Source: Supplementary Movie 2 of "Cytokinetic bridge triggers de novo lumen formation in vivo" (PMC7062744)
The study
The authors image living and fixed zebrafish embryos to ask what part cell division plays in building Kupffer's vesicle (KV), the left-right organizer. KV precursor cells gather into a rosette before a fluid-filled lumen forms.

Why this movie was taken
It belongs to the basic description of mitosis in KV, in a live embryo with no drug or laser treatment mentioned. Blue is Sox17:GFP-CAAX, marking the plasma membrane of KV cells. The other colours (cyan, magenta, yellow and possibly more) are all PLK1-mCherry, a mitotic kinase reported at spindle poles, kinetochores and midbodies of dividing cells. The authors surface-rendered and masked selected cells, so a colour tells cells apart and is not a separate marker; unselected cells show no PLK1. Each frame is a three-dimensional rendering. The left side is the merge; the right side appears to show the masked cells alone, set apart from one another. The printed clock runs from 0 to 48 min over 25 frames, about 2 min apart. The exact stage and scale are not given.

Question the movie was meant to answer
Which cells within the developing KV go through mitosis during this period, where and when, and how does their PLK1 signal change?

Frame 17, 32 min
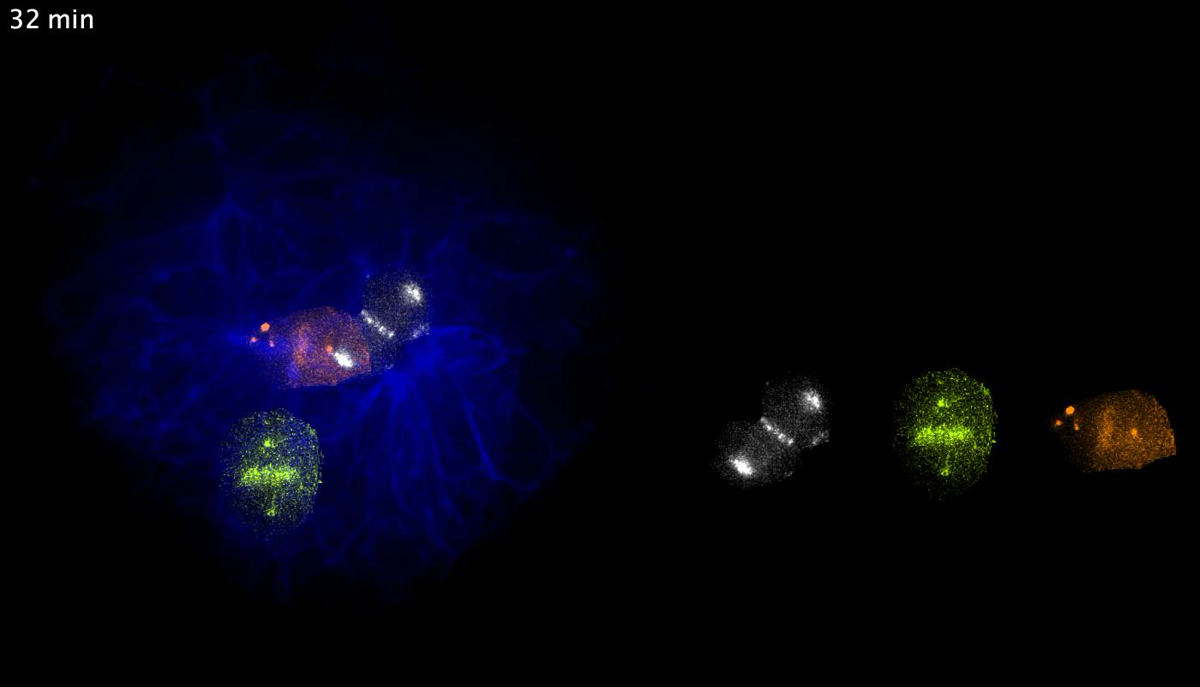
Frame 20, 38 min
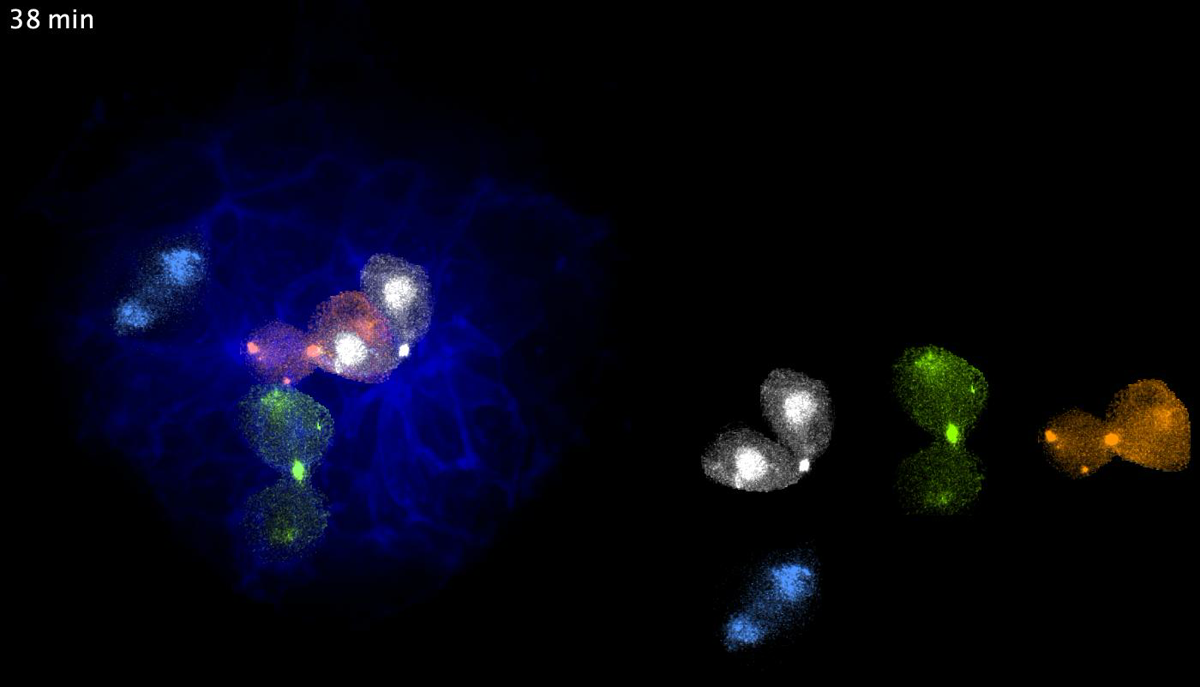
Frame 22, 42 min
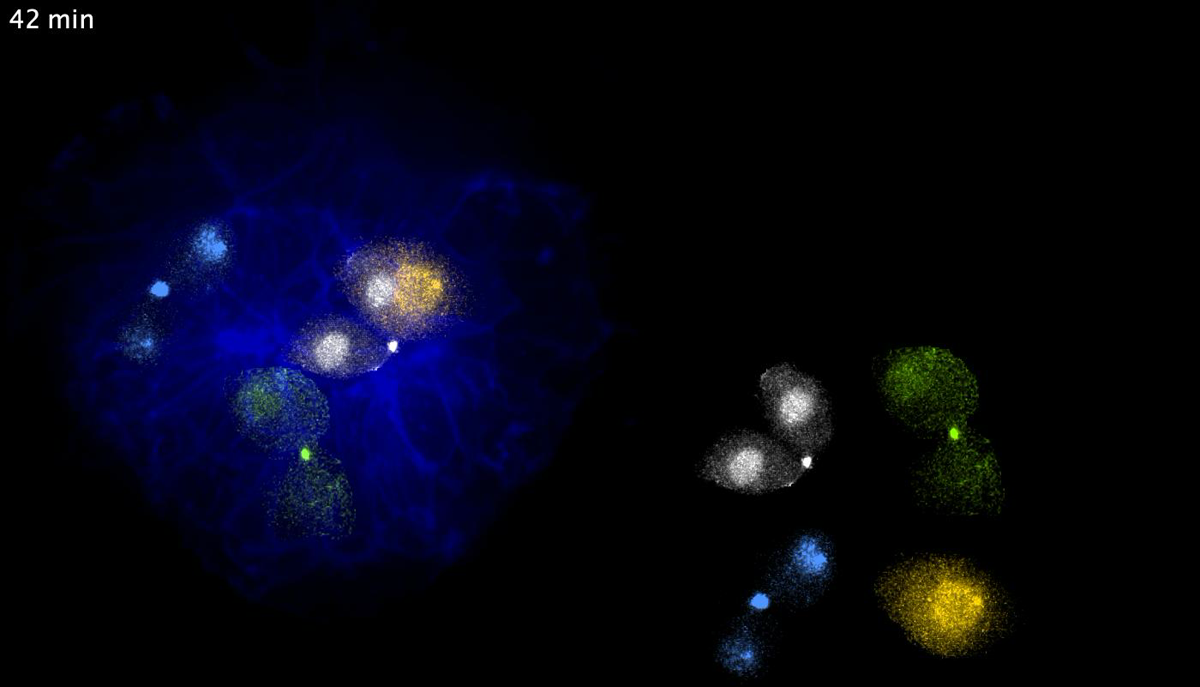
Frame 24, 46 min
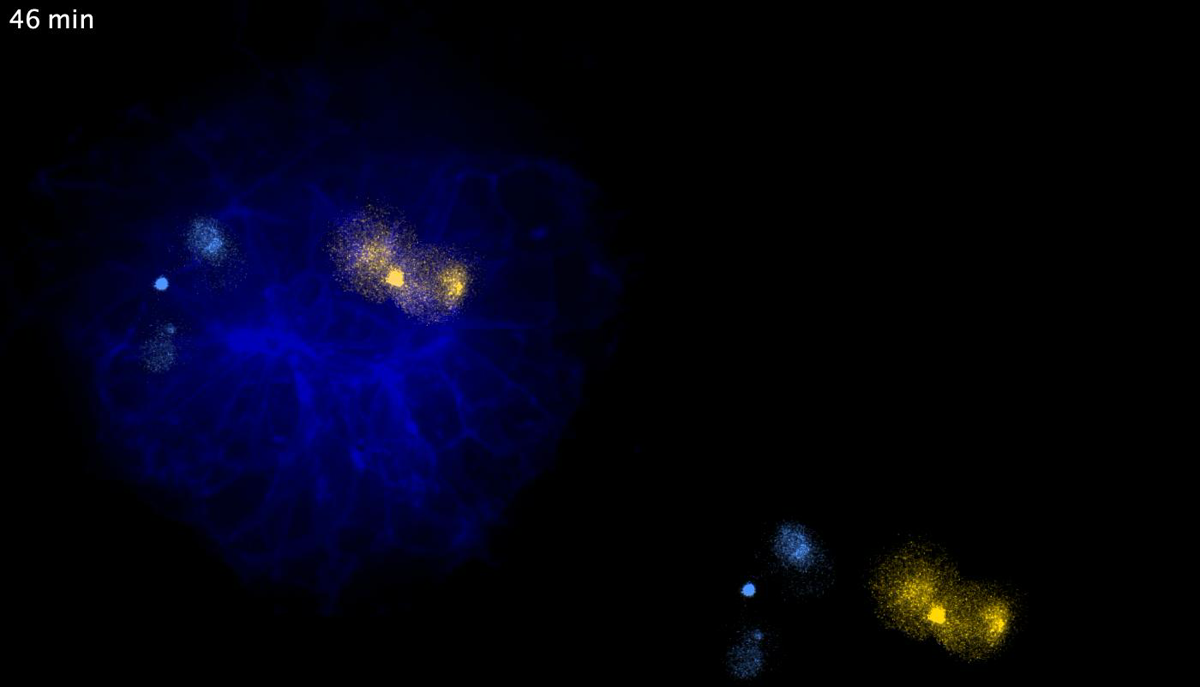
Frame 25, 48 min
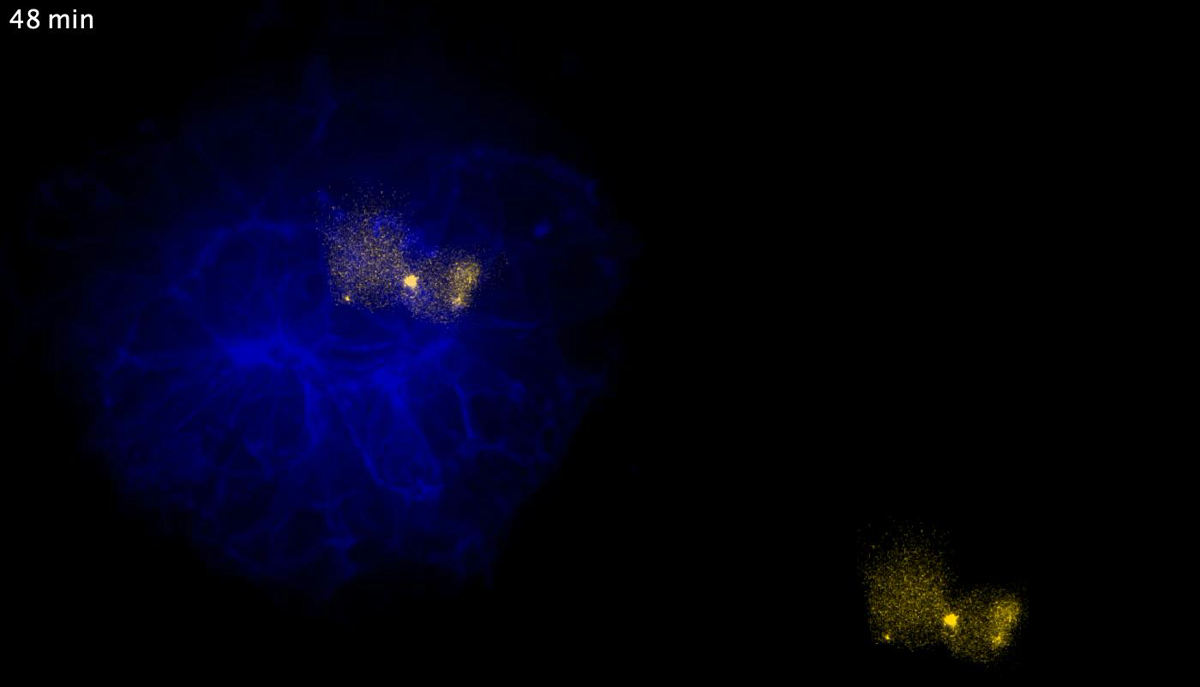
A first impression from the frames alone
Three separate divisions leave bridge-like PLK1 foci in a row between the rosette centres, where slit-like membrane gaps later show. Three precursor pairs place a compact PLK1 focus on nearly the same line: the second-rosette pair at its centre (30 min), the tapered pair part-way between the centres (38-40 min), and the main-rosette pair near the main centre (34-44 min). At 48 min Sox17 strands with narrow membrane-poor slits occupy about this zone. Midbodies are known sites of apical membrane delivery in cultured epithelia. My inference is that bridges from different divisions lay down a track of apical sites that helps fuse two rosettes into one lumen. The foci are never all shown at once, and depth, drift and removal of overlying masked cells could create the alignment.

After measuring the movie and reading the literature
Division remnants align, but no track is shown
In one forming zebrafish Kupffer's vesicle, 3 of 11 marked division remnants lie near a line between two clusters of cell tips, but two of the three simply sit at the clusters, as already published for one cluster, and the movie does not show them building a track or opening a gap.

The tests that the track idea needs could not be run or came out against it: there is no depth or polarity information, the lumen does not open on film, and the slits are not special to the zone.

Kupffer's vesicle forms when precursor cells point their tips at a rosette centre, where a lumen later opens. This embryo has two centres. The first reader saw bridges from three divisions in a row between them, with slit-like gaps later.

The three foci are real. Purple stays 11-26 px from the left centre over five frames, white 23-31 px from the right centre over six, and orange lies between, 10 px off the line. But these are 3 of 11 marked divisions; the other 8 lie roughly 80 px or more from either centre. So this film does not show bridges generally going to a centre, nor a row as the rule. A point as close to a centre as purple and white falls near the line 92.5% of the time, so only orange is independent, with a chance probability of 0.07-0.19. Against my reading, a broad-scatter null makes the whole alignment unlikely (P=0.014), though a central one does not (0.23).

The orange and white cells overlap by about half in projection, so they are partly stacked in depth; how deep their bridges lie is unknown.

Dark valleys cover 8.0% of the zone and 8.9% of the rest in the last frame, and were there early; the test does detect inserted slits. White and orange masks covered 63-71% of the zone in frame 21, so ending the masks uncovers membrane. A strand linked the centres in frames 8-12, before the orange and white bridges. The centres approach early, then fluctuate without completing fusion. The band between them does brighten late, as a merging apical zone might.

The ordinary part is published. The source paper reports bridges at the rosette centre and lumen site, many apical and many peripheral midbodies, and impaired lumens after ablation of a central bridge; Supplementary Fig 3a appears to show this white cell. Later papers report several KV rosettes becoming one. None of the 3 other movies opened shows a row; Movie 5 shows one bridge at one focus while foci draw together.

My reading, about 75%: one bridge at each of two centres, plus one division between them, makes a line. Seen: positions, strand and gaps. Untested: any cause. What is left as new is one bridge in one embryo. Raw stacks with a polarity marker until lumen opening, and ablation of a bridge between two rosettes, would decide.

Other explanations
1) Bridges from successive divisions lay an apical track that joins two rosettes. For: orange position; late band brightening; in Movie 5 one bridge accompanies foci that draw together. Against: only 1 of 11 bridges lies between the centres; the strand is already there; slits not specific; fusion incomplete. Untested: depth, polarity, ablation between rosettes. About 8%.
2) All three positions are projection coincidence, not placement at centres. For: rendering, half-overlapping cells, 8 of 11 elsewhere. Against: purple and white stay within 31 px of Sox17 centres for 5 and 6 frames. About 10%.
3) A confined space between two rosettes positions a division there, without any role in fusion. For: the orange pair is elongated along the line. Against: one pair. About 5%.
4) The orange focus is a spindle-pole spot. Against: it sits at the waist of a dumbbell pair right after division, as midbodies do in Supp Fig 2. About 2%.

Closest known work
PMC7062744 (opened, source): same - bridges at the rosette centre and lumen site, apical cargo, ablation test; differs - one centre, no row, no rosette merging.
PMC12148018 (opened, keyword passages; Development 2025), nearest: same - small rosettes containing dividing and post-mitotic cells coalesce into one, with bridges pointing to its centre before the lumen; differs - no bridge reported between two centres.
PMC10212091 (opened, passages; PLoS Genet 2023): same - KV can assemble multiple rosettes that become one; Rab35 clustering can leave two; differs - no midbody track in the passages read.
PMC10247533 (search opening only): mouse node rosettes coalesce. PMC4976216, PMC4822036 (search openings only): midbody or cleavage site guides apical membrane in culture.
Left as new: only one bridge lying between two centres in one embryo.

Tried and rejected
My first wording, that each bridge goes to its nearest rosette centre, was withdrawn: 8 of 11 do not in this film. A first valley detector found nothing in any frame and had no positive control (discarded); a second crashed; the rewritten one was checked with inserted slits. Automatic membrane peaks in Movie 5 jump between foci, so no merging rate is claimed. Rosette centres near masked cells in frames 14-23 are uncertain by about 10-20 px (my estimate); the right centre splits into two lobes, and separation changes by about 20 px with the choice of lobe.

